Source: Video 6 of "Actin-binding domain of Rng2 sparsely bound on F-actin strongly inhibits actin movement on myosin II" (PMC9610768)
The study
The authors use purified proteins, with no cells, to test how Rng2CHD, the calponin-homology actin-binding domain of the Schizosaccharomyces pombe IQGAP protein Rng2, affects actin filaments and their interaction with myosin II.

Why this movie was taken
It is a "landing assay". Rabbit skeletal muscle actin filaments labelled with rhodamine phalloidin (bright on dark) are in solution in a flow chamber with 1 mM ATP. The chamber surface is nitrocellulose coated with heavy meromyosin (HMM), a motor fragment of rabbit muscle myosin II. Raising KCl weakens electrostatic actin-myosin binding. The movie is one fluorescence panel made of successive sections, labelled at top left, with 100 or 200 nM Rng2CHD and 75 or 125 mM KCl; the first is 100 nM with 75 mM KCl. The last (200 nM, 75 mM KCl, "No HMM") is a control surface without HMM. The order of the middle sections is not stated. Playback is 7.5x real time; no clock is printed and the frame interval is not stated. Scale bar 10 µm.

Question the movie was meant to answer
In each condition, do actin filaments from solution settle on the surface, and if so, do they stay and do they move?

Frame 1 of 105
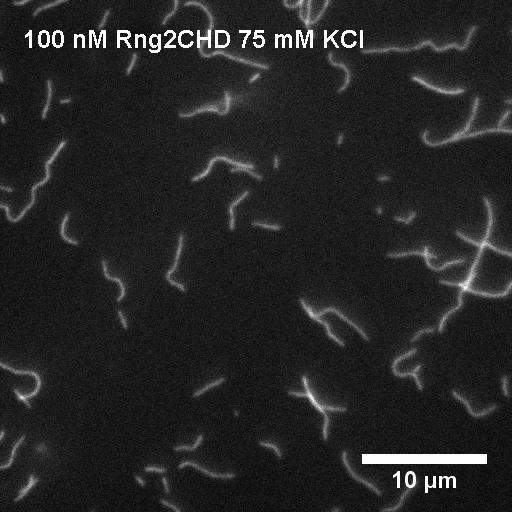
This is a reconstituted actomyosin system. Rabbit actin filaments meet a lawn of HMM, the two-headed motor fragment of myosin II, with ATP as fuel. Each head normally binds actin, releases phosphate and ADP as it strokes, then detaches on binding new ATP. Because skeletal heads spend little of each cycle strongly bound, a filament stays down and glides only if enough heads engage it in turn, and added salt weakens their electrostatic first contact. Rng2CHD binds the filament itself, so the experiment asks whether this changes capture, retention or sliding. Only actin is labelled; HMM and Rng2CHD are unseen.

At 100 nM Rng2CHD and 75 mM KCl, many filaments already lie at the surface: they are sharp along most of their length, from under 1 µm to roughly 10 µm, whereas freely diffusing filaments would blur in and out of focus. A faint haze beside one may be a loose segment or a filament still in solution. The bends and kinks would fit attachment at several points, and the crossings and Y-shapes are probably overlaps, though some Rng2CHD crosslinking is possible. One frame cannot show whether filaments glide or stay put, nor whether HMM or something else on the surface holds them.

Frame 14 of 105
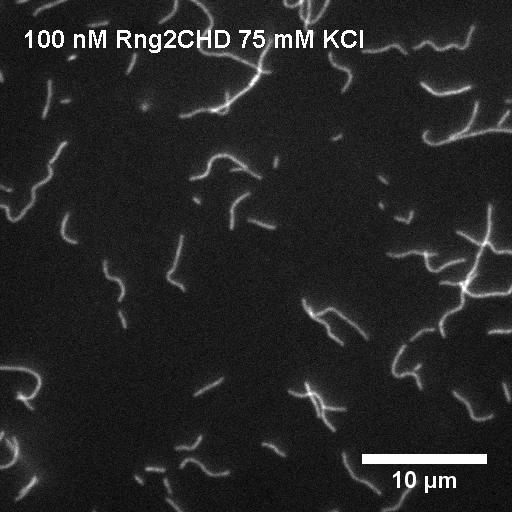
The surface is now capturing filaments from solution, and most stay where they attach. The haze noted earlier was a loose filament: it comes into focus early as a long strand across its neighbour, and its free end, still blurred at the tip, later reaches past another filament while its rear barely shifts, so this is probably further settling or slow creep. A blurred speck sharpens into a short filament, and others appear. One tiny filament disappears, so retention is not absolute.

Movement is slight. Several filaments bend, a few short ones swivel as if held at one point, and one slides under 1 µm along its length. Filaments gliding on HMM would travel several times further: in the companion recording without Rng2CHD they glide at 25 mM KCl, but at 75 mM KCl none lands. Rng2CHD therefore probably promotes attachment while slowing or blocking productive stroking. Direct sticking to the surface remains possible without the control.

At the right, the free end of a hooked filament swings until it points at the end of a neighbour. The narrow gap between them was wider at the start, so these are separate filaments and there is no sign that motor strain broke one.

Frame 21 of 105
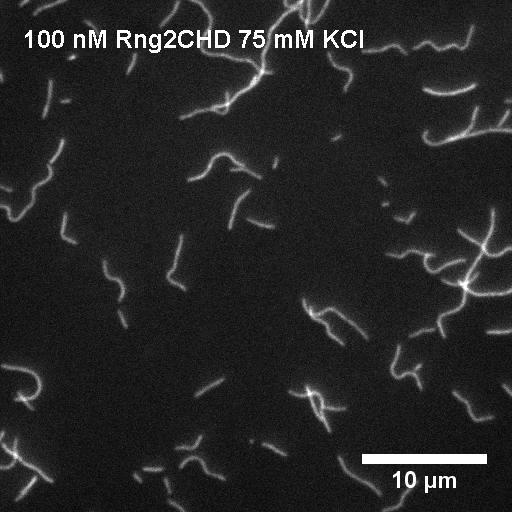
The surface keeps gaining actin, with filaments arriving faster than they leave. Beside the hooked filament at the lower left, a haze resolves into a sharp strand several µm long that crosses its neighbours and then stays, apart from one swinging end, so a filament came out of solution and was captured along its length. The long strand that landed earlier near the top keeps settling: its blurred free end sharpens onward until it meets the group above, while the part already down stays in place. Contact probably spreads along it as more HMM sites come within reach. A tiny fragment lands lower down. Not every encounter succeeds: one blurred filament drifts out of focus without attaching, and one very short one that had been down leaves, as expected if it had few attachment points.

Captured filaments still do not glide. A V-shaped one relaxes into a smooth arc and shifts about 0.4 µm, and some free ends swing. This suggests a few contacts release and re-form while others hold, probably heads cycling with little net stroke, though thermal motion could suffice. The hooked filament's free end swings away from its neighbour again, reopening the gap between these two separate filaments.

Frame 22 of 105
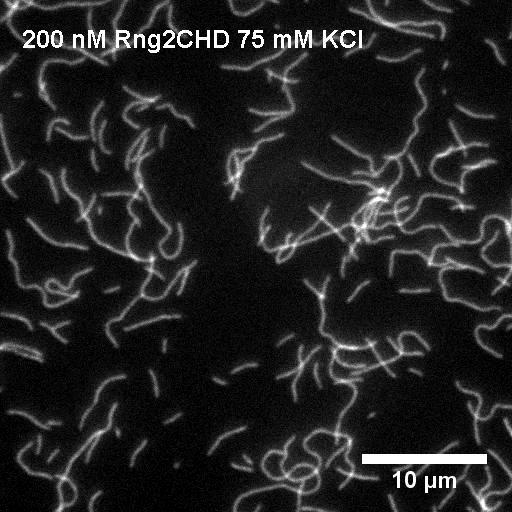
A new preparation begins here, so the jump in filament number is a change of condition rather than a burst of landing. With Rng2CHD doubled to 200 nM and salt still at 75 mM, the surface already holds far more actin: filaments from about 1 µm to over 10 µm lie sharply in focus along their length, as expected if they are held at many points. This argues that more Rng2CHD on the filaments does not stop them attaching to the HMM surface and may favour it, although time since loading, filament concentration or choice of field could also differ.

Many filaments now meet in crossings, loops and one dense tangle. Chance overlap on a crowded surface explains much of this, but the tangle and the closely paired strands could also reflect crosslinking by Rng2CHD, probably before landing. This first view cannot show whether these filaments glide, and direct sticking still awaits the control without HMM.

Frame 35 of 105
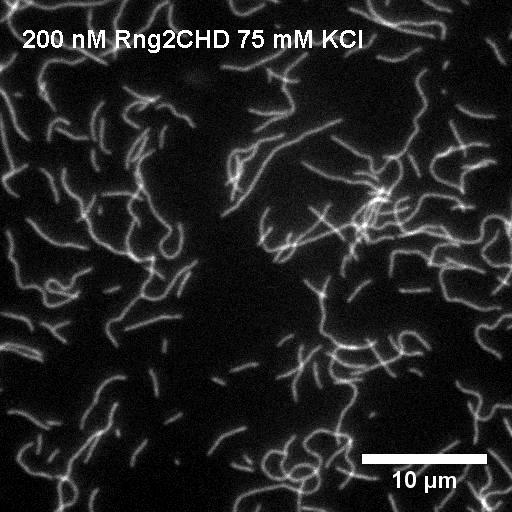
The surface captures actin from solution and holds it almost motionless at 200 nM Rng2CHD. The clearest case is a filament about 13 µm long that lands beside the looped bundle near the centre. Its middle sharpens first while both ends are still blurred, then contact spreads outward until the whole length is in focus. This zippering is expected when the first attachment brings neighbouring actin within reach of more surface sites. Once down, the filament keeps its position and gentle curve, with no gliding.

A shorter filament of about 4-5 µm also settles at the upper left, and a strand comes to lie alongside one leaving the dense tangle, either newly landed or a loose part settling. Existing filaments hardly shift and none clearly leaves, so retention looks at least as firm as at 100 nM. With ATP present, Rng2CHD probably favours holding by HMM over productive sliding, but direct sticking to the surface would look similar until the no-HMM control.

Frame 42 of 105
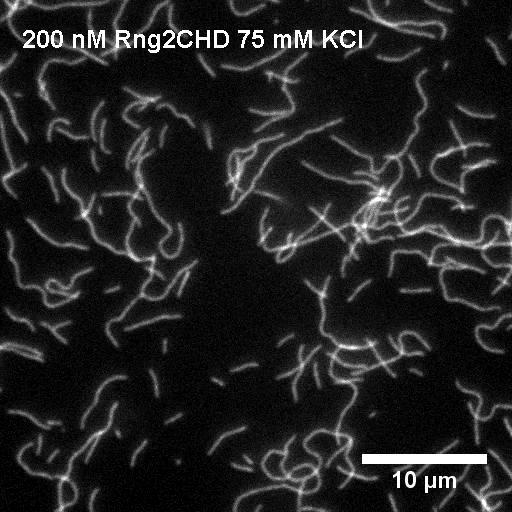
The surface is still recruiting actin at 200 nM Rng2CHD, and three filaments of about 2 µm land almost together in the open area left of centre. Blurred patches wander there first, as filaments do while diffusing above the focal plane, and then three short filaments sharpen within the last frame or two. The one that meets the long, recently captured filament is crisper at that junction and fainter at its outer end, so it is probably attached at one end and still settling. It may be held by HMM beneath or by a Rng2CHD crosslink to its neighbour; actin fluorescence cannot tell these apart. The strand that came down beside the tangle also extends several µm further along its neighbour, to the edge of the field, probably as the rest of a long filament settles rather than by sliding.

Other filaments already down keep their bends and positions. A few loose ends swing slightly and one short filament at the left edge shifts by about 0.4 µm, but none glides. Only one fragment well under 1 µm leaves. Nearly all short filaments, with few possible motor contacts, stay down, which fits strengthened but unproductive binding. The newcomers have been down too briefly to judge how long they stay.

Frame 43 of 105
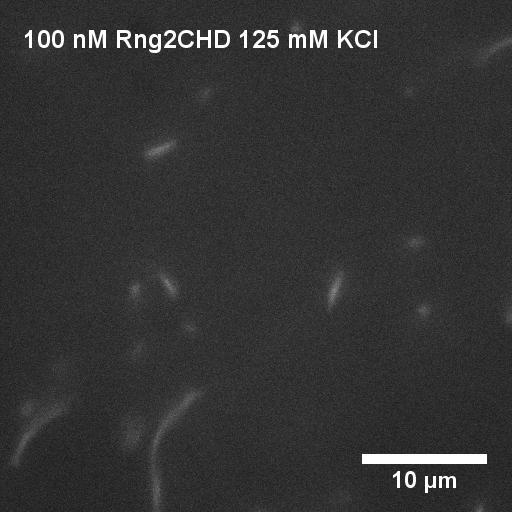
A new preparation starts here, with Rng2CHD back at 100 nM but salt raised to 125 mM, so the filaments have not detached from the previous surface. The fair comparison is the first section, with the same Rng2CHD at 75 mM KCl, where many filaments already lay sharply in focus. Here the surface holds little or no actin. A handful of filaments are in view, and most are soft smudges or fade along their length, as expected of filaments diffusing just above the surface. Two rods of about 3 µm are crisper and could be touching down. The longest, over 10 µm, curves smoothly without the kinks that suggested many anchor points.

The extra salt probably screens the charges that bring HMM heads and actin together, so first contacts fail. It could also weaken Rng2CHD's own grip on actin, or any direct sticking to the surface. A single frame cannot show whether any filament is held or moving, and a shorter time since loading could also leave the surface sparse.

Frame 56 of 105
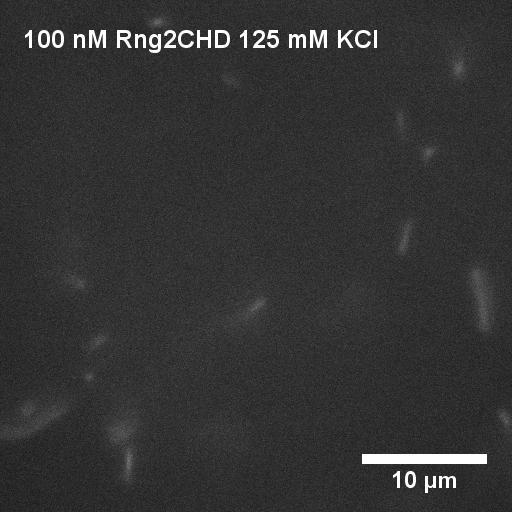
At 125 mM KCl, filaments in solution keep reaching the surface but almost none are captured. The two crisp rods that might have been touching down do not stay: one drifts and blurs away, while the other swivels and then fades. The longest filament straightens and dissolves into a broad smear above the focal plane, and others of about 1-5 µm come near the surface without settling. They shift sideways and rotate as well as along their length, so this is Brownian motion rather than motor-driven gliding.

Because actin repeatedly comes close and leaves, a short time since loading now explains the sparse surface less well. More likely, screened charges make HMM contacts too rare or brief to hold a filament, even with 100 nM Rng2CHD present, although salt could also loosen Rng2CHD from actin.

Two local exceptions lie at the lower left. A curved filament stays beside a fixed hazy spot while its free end swings. Beside a second fixed spot, a short stretch of filament, perhaps the tip of the long one, comes into focus and swings about the spot. Both are probably tethered at one place, by HMM, an aggregate or nonspecific sticking.

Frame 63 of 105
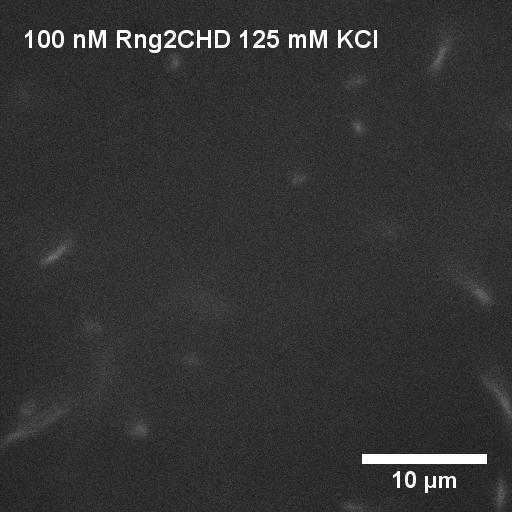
At 125 mM KCl the filaments stay mobile, and the HMM surface still fails to hold them. A filament of about 3 µm near the left edge comes into focus, as if touching down, but then swings through most of a right angle while its near end drifts along. Another, at the upper right, does the same. Two or more bound heads would stop such turning, so each filament has at most one fleeting contact. The 5 µm filament at the right lingers yet tilts, blurs and sharpens. The rod that had swung about the second hazy spot at the lower left blurs, drifts aside and fades while the spot itself stays, so that hold was temporary.

Movements are sideways as often as lengthwise, as expected of diffusion rather than gliding. Salt therefore probably makes HMM binding too brief for a second head to engage, and 100 nM Rng2CHD does not rescue it. The curved filament at the lower left persists, straightening somewhat beside its unmoving spot, which supports a local tether as the lasting exception.

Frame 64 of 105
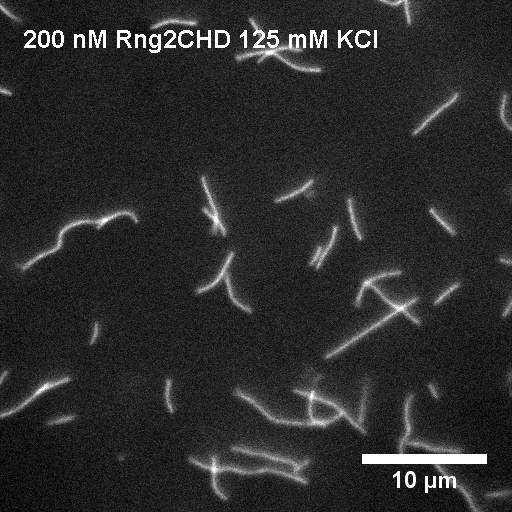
A new preparation starts here: salt stays at 125 mM KCl while Rng2CHD is doubled to 200 nM, so the filaments did not land between these two frames. This surface already holds many filaments, about 1 to over 10 µm long and mostly sharp from end to end, whereas at 100 nM they drifted by as smudges. The wavy strand at the left forks partway along, so it is probably two overlapping filaments; the longer one keeps a tight bend away from the overlap that free actin would relax, so it is probably pinned at several points.

More Rng2CHD therefore seems to restore capture that salt had abolished. If salt loosens Rng2CHD from actin, the higher dose could restore its coverage, and the decorated filament could then hold HMM longer despite screened charges. Loading time could also differ, and nonspecific sticking remains possible.

Attachment is incomplete in places: beside the looped group below centre, two strands blur toward their outer ends, probably still loose. Crossings and close pairs may be overlaps or Rng2CHD crosslinks. Gliding and retention cannot be judged yet.

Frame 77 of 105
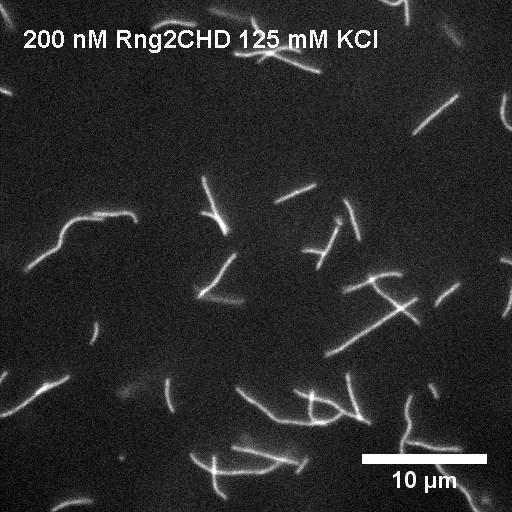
At 200 nM Rng2CHD and 125 mM KCl, the surface holds most filaments without gliding, but the grip is looser than at 75 mM. Two short filaments, one at the lower left and one right of centre, tilt out of focus and leave early on, while a filament of about 3 µm lands near the bottom edge and stays.

Many others are held only in part. The lower arm of the central Y lifts away, blurs and swings, then hovers against its partner's lower end. The loose strand by the looped group pivots widely about its lower end before coming into sharp focus. Such swivelling fits one or a few attachments, probably HMM contacts that salt makes shorter-lived, although Rng2CHD crosslinks could hold strands at junctions. The higher dose therefore probably restores retention only partially, and direct sticking remains possible.

The two overlapping filaments at the left separate briefly at their shared stretch and rejoin, and one outer end lifts and settles again. The tight bend of the longer one nevertheless stays in place throughout, which supports pinning at several points along its middle.

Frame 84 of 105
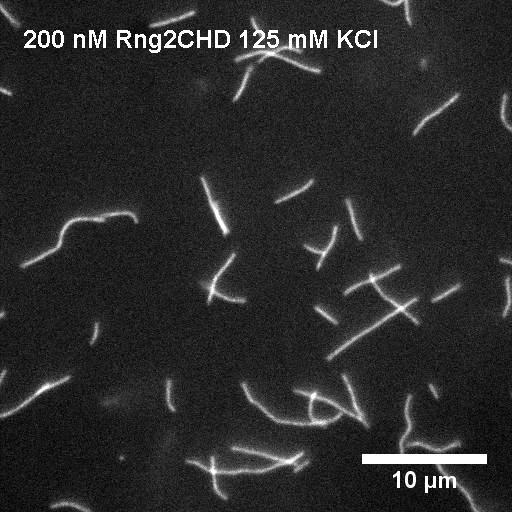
At 200 nM Rng2CHD the HMM surface keeps capturing actin despite 125 mM KCl, and the captured filaments still do not glide. A filament of about 3 µm below the upper cluster goes from a haze to a sharp line over a few frames and stays. One of about 2 µm right of centre sharpens only at the end, too late to judge retention. The lower arm of the central Y, which had been hovering, settles across its partner.

Capture is still selective: a blurred filament at the lower left nears focus, then fades away, as if its contacts broke before more could form. Held filaments bend and swing at their free ends, probably thermally between sparse, short-lived HMM attachments.

Above the Y, a short side branch swings in and lies along its neighbour, brightening that stretch. Rng2CHD crosslinking could favour this, but chance overlap is possible, and direct surface sticking remains untested.

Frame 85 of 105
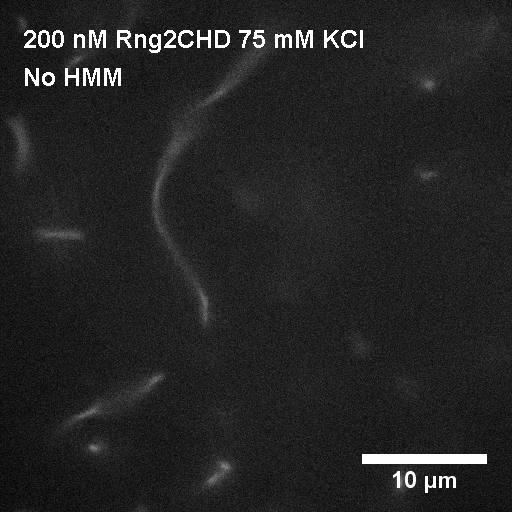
This is the control preparation, without HMM, so the filaments have not detached from the previous surface. Rng2CHD is at 200 nM and salt at 75 mM, the condition in which the HMM surface held a crowd of sharp filaments. Without the motor, the surface appears to hold little or no actin: only a few filaments and specks are in view, most of them soft or smeared. The longest strand, over 20 µm, sweeps in a smooth S without pinning kinks and blurs unevenly, as expected of actin undulating in solution; it could be one filament or two lying end to end, since its blurred upper part hides any gap. The filament of about 9 µm at the lower left is smeared across its middle, probably by movement during the exposure.

Rng2CHD-decorated actin therefore seems not to stick readily to the surface itself, which weakens the direct-sticking explanation and points to HMM as the tether at 75 mM KCl. The straight rod of about 4 µm at the left is crisper and could be touching down. One frame cannot show whether it stays, and a shorter time since loading could also leave the surface sparse.

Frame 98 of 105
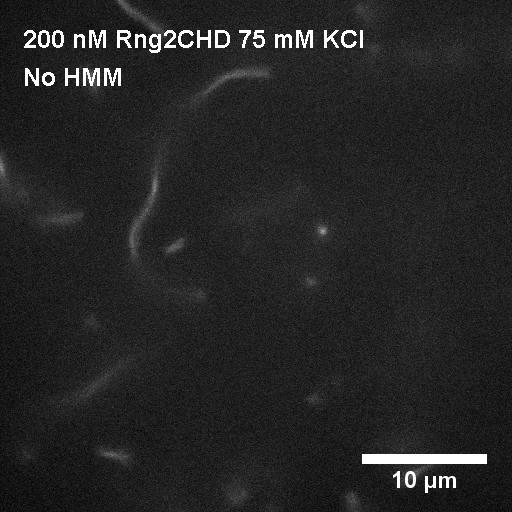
Without HMM, Rng2CHD-decorated actin keeps reaching the surface but does not stay. The crisp rod at the left that might have been touching down blurs and dissolves into a smear; a curved filament, probably the same one, then appears there at a new angle, so it was only passing through focus. The 9 µm filament at the lower left sharpens and blurs along different stretches, then fades, while short filaments and specks come and go.

The long S-shaped strand proves to be two filaments lying nearly end to end: facing ends show across a gap almost at once and again in several later frames. Both remain in the area, but their bends keep changing and no stretch stays sharp, so high drag probably slows their diffusion rather than an anchor holding them.

Because filaments repeatedly approach and leave, short loading time is now a poor explanation for the sparse surface. Direct sticking cannot readily explain the stable capture at 75 mM KCl; HMM is probably the tether, with Rng2CHD favouring holding over sliding.

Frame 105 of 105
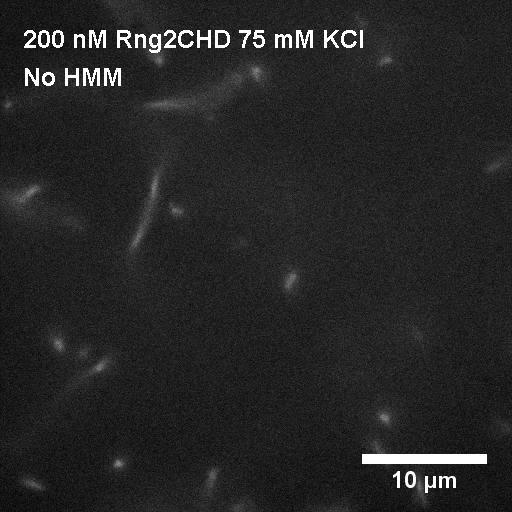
Without HMM, actin carrying Rng2CHD still diffuses past the surface and does not settle. The two long filaments stay nearly end to end, with a gap between their facing ends in several frames. The lower one bends sharply, straightens, then bends again while its lower part leaves focus, so Brownian forces reshape it freely. The short filament beside it turns and drifts by almost 3 µm, and the filament at the lower left sharpens, then mostly fades again.

Rng2CHD-decorated actin therefore does not readily stick to this surface at 75 mM KCl, leaving HMM as the likely tether where filaments stayed. At 125 mM KCl, capture at 200 but not 100 nM suggests that Rng2CHD strengthens that attachment, probably by prolonging actin-HMM binding without productive sliding. No section lacks Rng2CHD, so this movie alone cannot show that it stops gliding.

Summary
Purified actin filaments diffuse to a surface and stay only if enough bonds form before the first one breaks. HMM heads, cycling on ATP, probably supply those bonds, while Rng2CHD binds actin, probably sparsely: its N-terminal region has a reported Kd near 0.9 µM (PMC8315802). No clock is shown, so times are frame numbers.

At 100 nM Rng2CHD and 75 mM KCl (frames 1-21), filaments land and mostly stay, shifting under about 1 µm. At 200 nM (22-42), the surface holds more actin, almost nothing moves, and only one tiny fragment clearly leaves. At 125 mM KCl with 100 nM (43-63), filaments approach, swivel and drift away, probably because salt weakens actin-HMM contact. With 200 nM at the same salt (64-84), capture returns, though some filaments swing or leave. Without HMM (85-105), filaments at 200 nM and 75 mM KCl keep diffusing, so HMM is probably the tether. Rng2CHD probably prolongs attachment without productive stroking; salt-dependent loss of Rng2CHD from actin could contribute.

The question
Filaments settle and mostly stay at 75 mM KCl with 100 nM (frames 1-21) or 200 nM Rng2CHD (22-42). At 125 mM KCl they do not settle stably with 100 nM (43-63), apart from two possible local tethers, one of them temporary, but most do with 200 nM (64-84). Without HMM none settles stably (85-105). Captured filaments bend, swing or creep slightly; none shows sustained gliding.

The movie answers landing, staying and moving clearly for these sections. It answers the cause only partly: no section lacks Rng2CHD, the no-HMM control covers only 200 nM at 75 mM KCl, and each condition shows one field. The paper's companion landing movie fills part of this gap: on HMM without Rng2CHD, no filament lands at 75 mM KCl, and filaments land and glide at 25 mM. So Rng2CHD promotes capture as well as accompanying the loss of gliding.

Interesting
1. Captured filaments have tight kinks at 75 mM KCl (frames 1, 35), are straighter at 125 mM (84), and bend smoothly without HMM (105): over 1 µm of filament the direction turns by about 27°, 13° and 8° on average. Filaments gliding on HMM without Rng2CHD at 25 mM KCl turn just as much (about 30°), so the kinks do not require Rng2CHD. Surface contacts may freeze thermal bends, or strokes may buckle filaments before they stall. I am fairly sure of the trend, unsure of the cause. Test: image landing faster, and compare with ATP-free HMM, which binds without stroking.

2. One 13 µm filament attached at its middle and then outward (frames 23-29). This could be simple zippering or cooperative binding, in which one bound HMM favours the next. The event is clear; cooperativity is a guess. Test: measure the spreading rate against HMM density and Rng2CHD dose.

3. Filaments form a tangle and close pairs at 200 nM (frames 22-35), and one side branch folds onto its neighbour (by 84). Rng2CHD may crosslink actin; confidence is low, since overlap is likely and the equivalent part of IQGAP1 is reported to be monomeric and not to bundle actin (PMC8315802). Test: two-colour filaments with Rng2CHD in solution without HMM, plus low-speed sedimentation.

